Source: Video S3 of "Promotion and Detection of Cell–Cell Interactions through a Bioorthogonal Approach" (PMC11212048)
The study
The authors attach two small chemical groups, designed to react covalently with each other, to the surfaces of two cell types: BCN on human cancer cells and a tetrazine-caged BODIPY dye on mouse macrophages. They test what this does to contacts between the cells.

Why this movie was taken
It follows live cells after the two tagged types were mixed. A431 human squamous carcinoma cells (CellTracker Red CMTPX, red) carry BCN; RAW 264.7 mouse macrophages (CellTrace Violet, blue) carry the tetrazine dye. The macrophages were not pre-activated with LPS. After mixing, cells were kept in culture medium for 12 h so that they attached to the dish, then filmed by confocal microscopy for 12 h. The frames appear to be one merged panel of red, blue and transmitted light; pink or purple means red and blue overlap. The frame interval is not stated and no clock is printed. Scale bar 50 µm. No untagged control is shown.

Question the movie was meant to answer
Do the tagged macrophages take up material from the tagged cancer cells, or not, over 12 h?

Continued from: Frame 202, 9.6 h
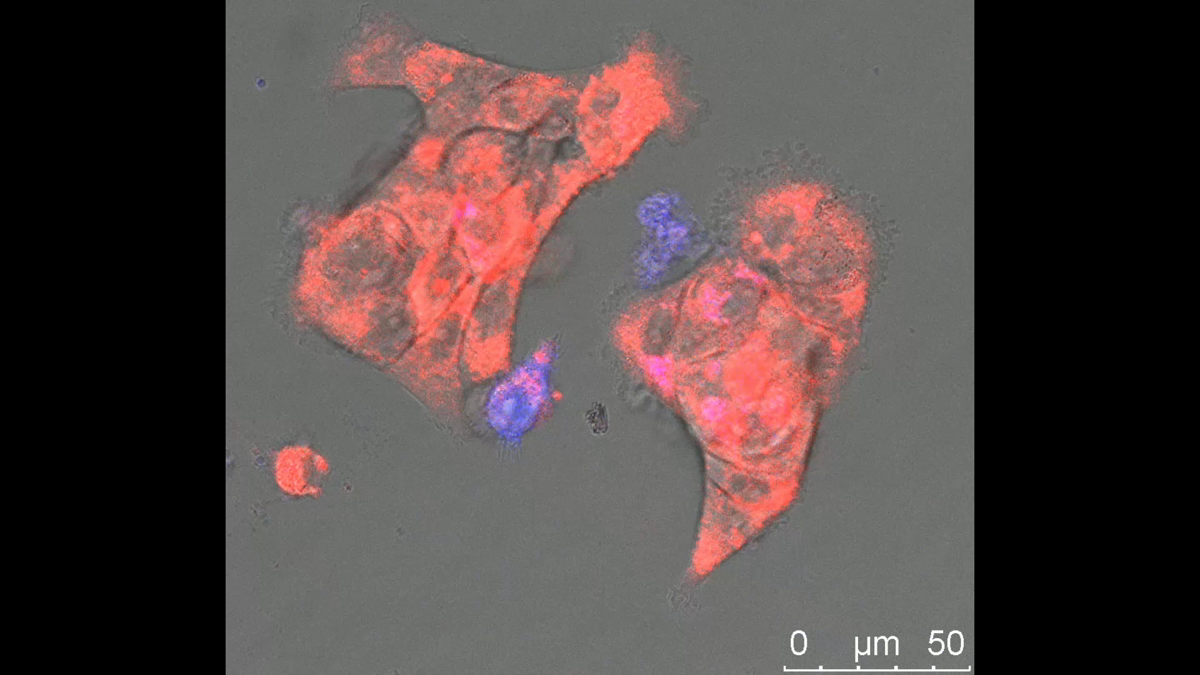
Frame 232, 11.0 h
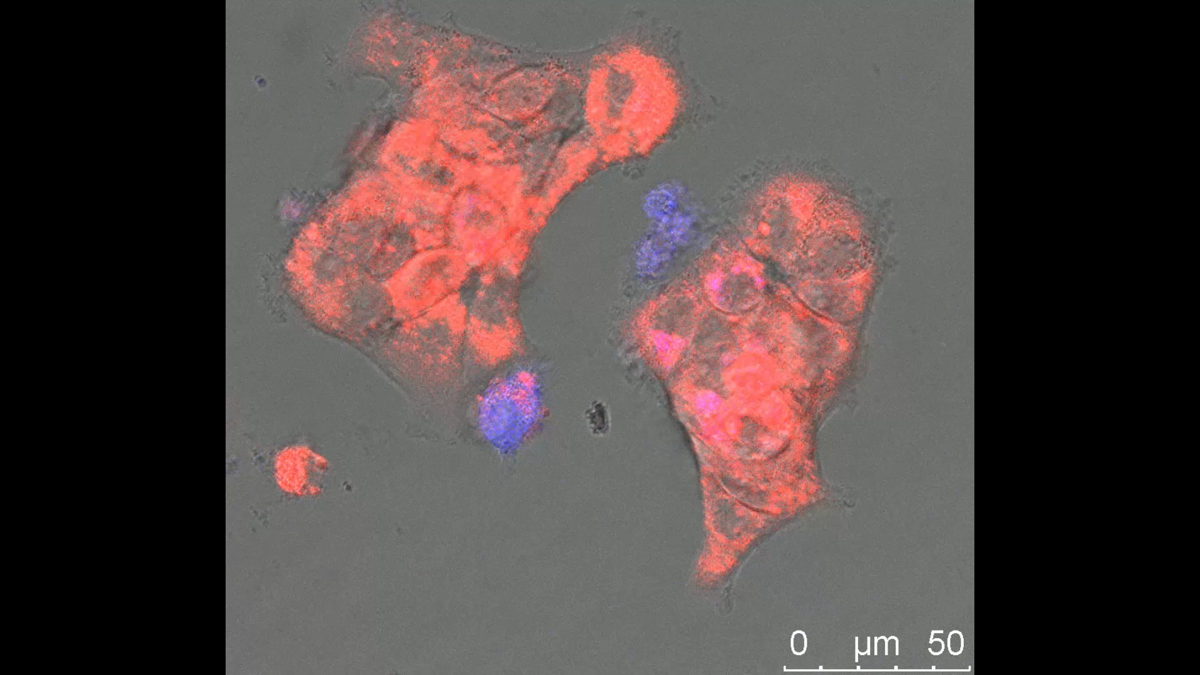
The macrophage at the first island's tip retracts its leading process, shortening from about 28 to 22 µm by 11.0 h, and its CellTracker Red granules come with it. They gather mostly in a cap on the side facing the island, beside the violet cell body. Granules that stay with the cell through this reshaping are probably tumour pieces in endosomes, although firmly stuck surface fragments would move the same way. The grey remains of the small A431 cell still form a pale lump on its flank at 10.1–10.6 h but are only a faint smear at 11.0 h; I saw no engulfment, so they may be hidden, out of focus or dispersed.

In the first island, the double-labelled streak becomes a crescent around a round, dye-poor centre by 10.1 h, then fades. A sharper crescent forms in the second island's upper cluster. Both suggest violet material in cytoplasm around a nucleus or vacuole, so the border location I proposed now looks less likely, though the owner remains unknown.

The A431 cells keep remodelling: the corner cell rounds again, the second island pushes out a new side protrusion, and by 10.6 h a small gap opens between neighbouring cells in each island, where they appear to loosen from one another. The macrophage chain stays violet.

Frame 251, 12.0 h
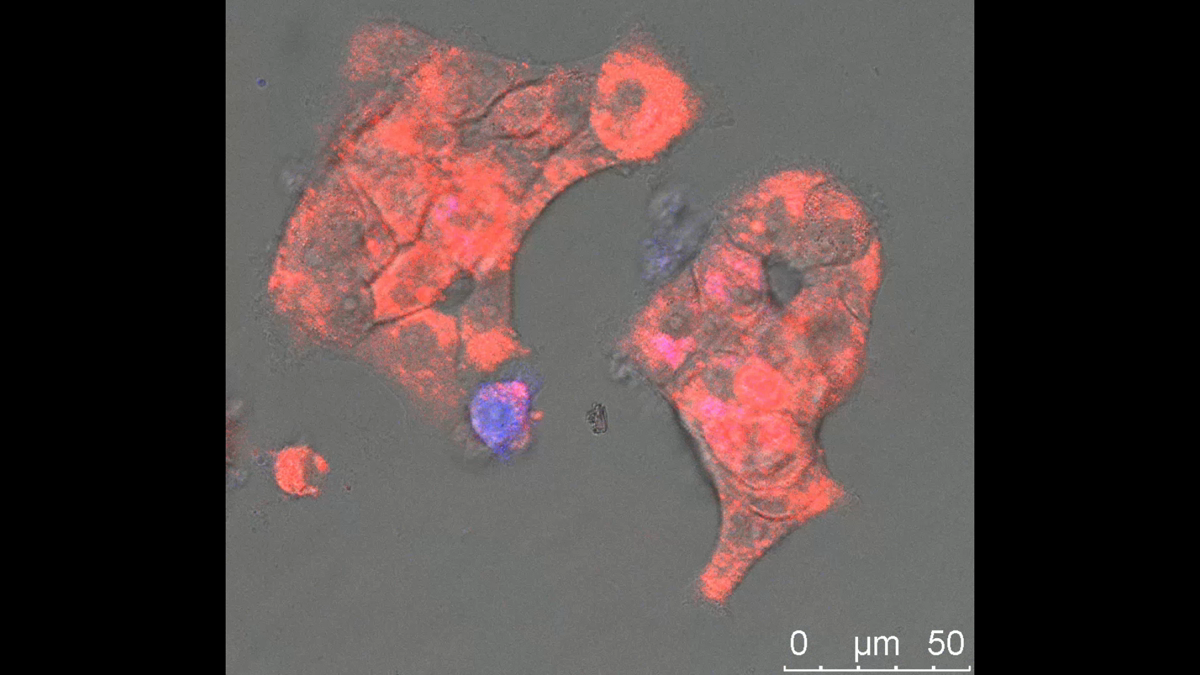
The macrophage at the first island's tip ends the movie as the clearest candidate for partial uptake. The macrophage chain dims by 11.5 h and is only a blur at 12.0 h while cell borders sharpen, so the view probably moves to a lower plane. In that plane CellTracker Red granules still crowd the island-facing side around a smooth CellTrace Violet centre, which supports tumour pieces in endosomes rather than fragments resting on top; pieces stuck along its side remain possible, and the granules now lie more toward its edge than its middle. A small grey body at its lower flank could be a bleb or the small A431 cell's remains.

The A431 islands stay cohesive, but neighbouring cells keep drawing apart: the small gap in each island widens between 11.0 and 12.0 h, although the lower plane also makes them clearer. The corner cell spreads a thin lamella. The double-labelled crescent in the second island breaks into patches, still without a clear owner.

Over 12 h, one macrophage probably nibbled tumour material, the chain showed no detectable uptake while it was in focus, and no whole A431 cell was seen engulfed. Without an untagged control, the click bond's contribution remains untested here.

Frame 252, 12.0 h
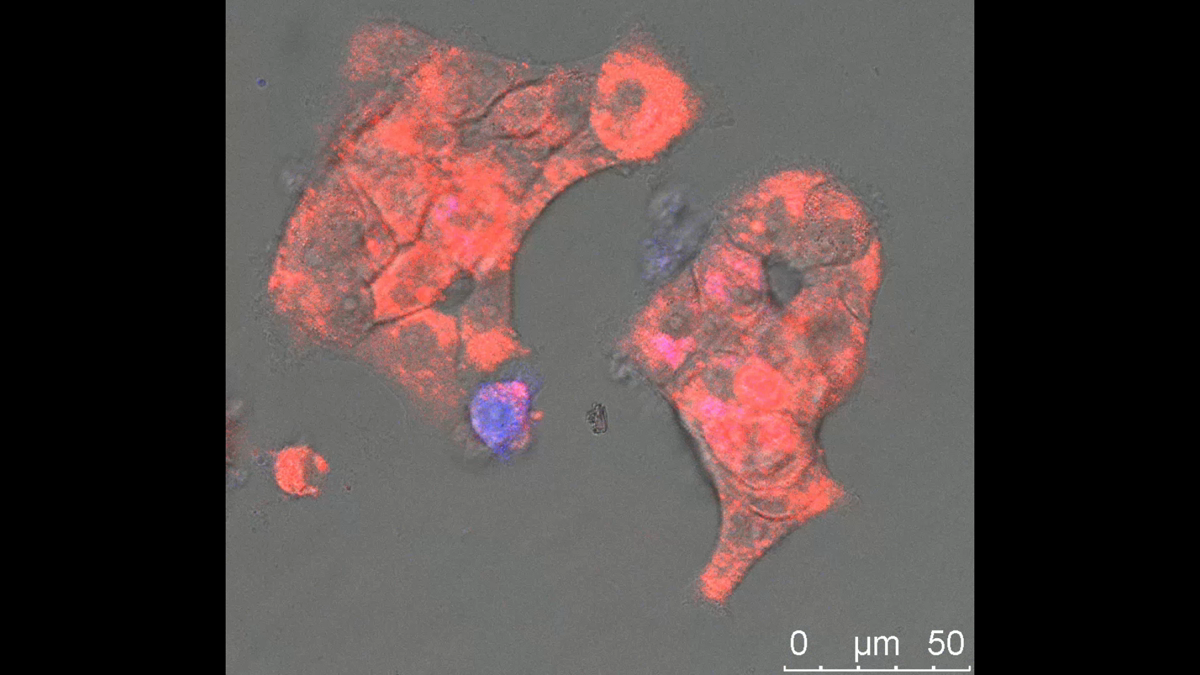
The cells cannot be followed any further here, because this frame repeats the image already seen at 12.0 h. The macrophage at the first island's tip keeps its CellTracker Red granules on the side facing the A431 cells, beside its smooth CellTrace Violet centre. The A431 borders, the gaps between cells and the double-labelled patches in both islands are the same for the same reason. This adds no evidence for or against uptake, and says nothing about whether the granules or contacts are stable.

The movie therefore still supports probable partial uptake by one macrophage, with the double-labelled material inside the islands unassigned. The chain macrophages are too blurred in this final plane to be judged.

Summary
A431 cells hold together as spreading islands, while RAW macrophages probe their edges. BCN and tetrazine should bond the two surfaces, but uptake still requires the macrophage to wrap or nibble its target. At 0 h most macrophages show mainly CellTrace Violet. The one at the first island's tip already carries CellTracker Red specks at its rim. It keeps hold of a small A431 cell or fragment, and the two move together until about 8.6 h. Specks spread through one half of the macrophage at 3.4–3.9 h, are peripheral again at 4.8 h and 6.8 h, and overlie its centre from 7.2 h. From 7.7 h it crawls toward the island, trailing retraction fibres. By 9.6 h granules crowd its leading half, while the small A431 cell has faded to a grey body that is hardly distinct by 11.0 h. The granules stay with the macrophage as it shortens, through 12.0 h. The macrophage chain shows no clear uptake while in focus. The islands keep remodelling, one A431 cell probably divides between 5.8 and 6.2 h, and small gaps open between A431 cells from about 10.6 h.

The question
Partly. One tagged macrophage probably took up pieces of a tagged cancer cell. CellTracker Red overlies at most about 3% of its central area up to 2.4 h, but 20–30% at 9.6–11.5 h, peaking at 10.6 h, and about 14% at 12.0 h. Their persistence through its change of shape favours endosomes, although a single plane cannot exclude fragments stuck to its surface. Rim specks were present from the start, so some transfer or sticking predates filming. No whole A431 cell was seen engulfed, but the cells were recorded only about every half hour, and trogocytosis can take minutes (in NK cells, PMC7956485), so single nibbles would be missed. The chain at 3.9–9.6 h shows that contact or proximity does not always lead to detectable uptake. Two companion volumes, which the paper describes as taken after 30 min, show activated dye at cell contacts in one and none in the other, presumably the untagged control. They bear on bonding, not uptake, so this movie cannot credit uptake to the bond.

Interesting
Double-labelled bodies in the second island grow in area about fourfold between 3.9 and 9.6 h, and some form crescents around dye-poor centres that look like nuclei. Tumour cells may be taking up macrophage material, the reverse of the expected direction, or macrophages may have entered the island. A slow focus shift may exaggerate the rise. I am moderately sure of mixed material, but unsure of its owner. Z-stacks with membrane and lysosome markers would tell.

The chain macrophages change from separate round cells at 0 h to a granular cluster by about 7.7 h, without clearly flattening beyond a thin fringe. The macrophage that crawls is the one that gains granules. The chain may be dying or tightly aggregated, which would explain its lack of uptake. My confidence is low; viability dyes and a bead-uptake test would help.

The small A431 cell loses its dye between 7.7 and 9.1 h, while a nearby isolated A431 cell stays equally bright for 12 h. General bleaching is therefore unlikely. A grey outline persists at the macrophage's flank afterwards, so the cell may have been lifted above the focal plane; lysis or nibbling also remain. The isolated cell only draws in small projections, and may be dead or fixed in place. Confidence is moderate for the contrast, low for its cause. Death reporters, z-stacks and a pH-sensitive tumour label could separate these.

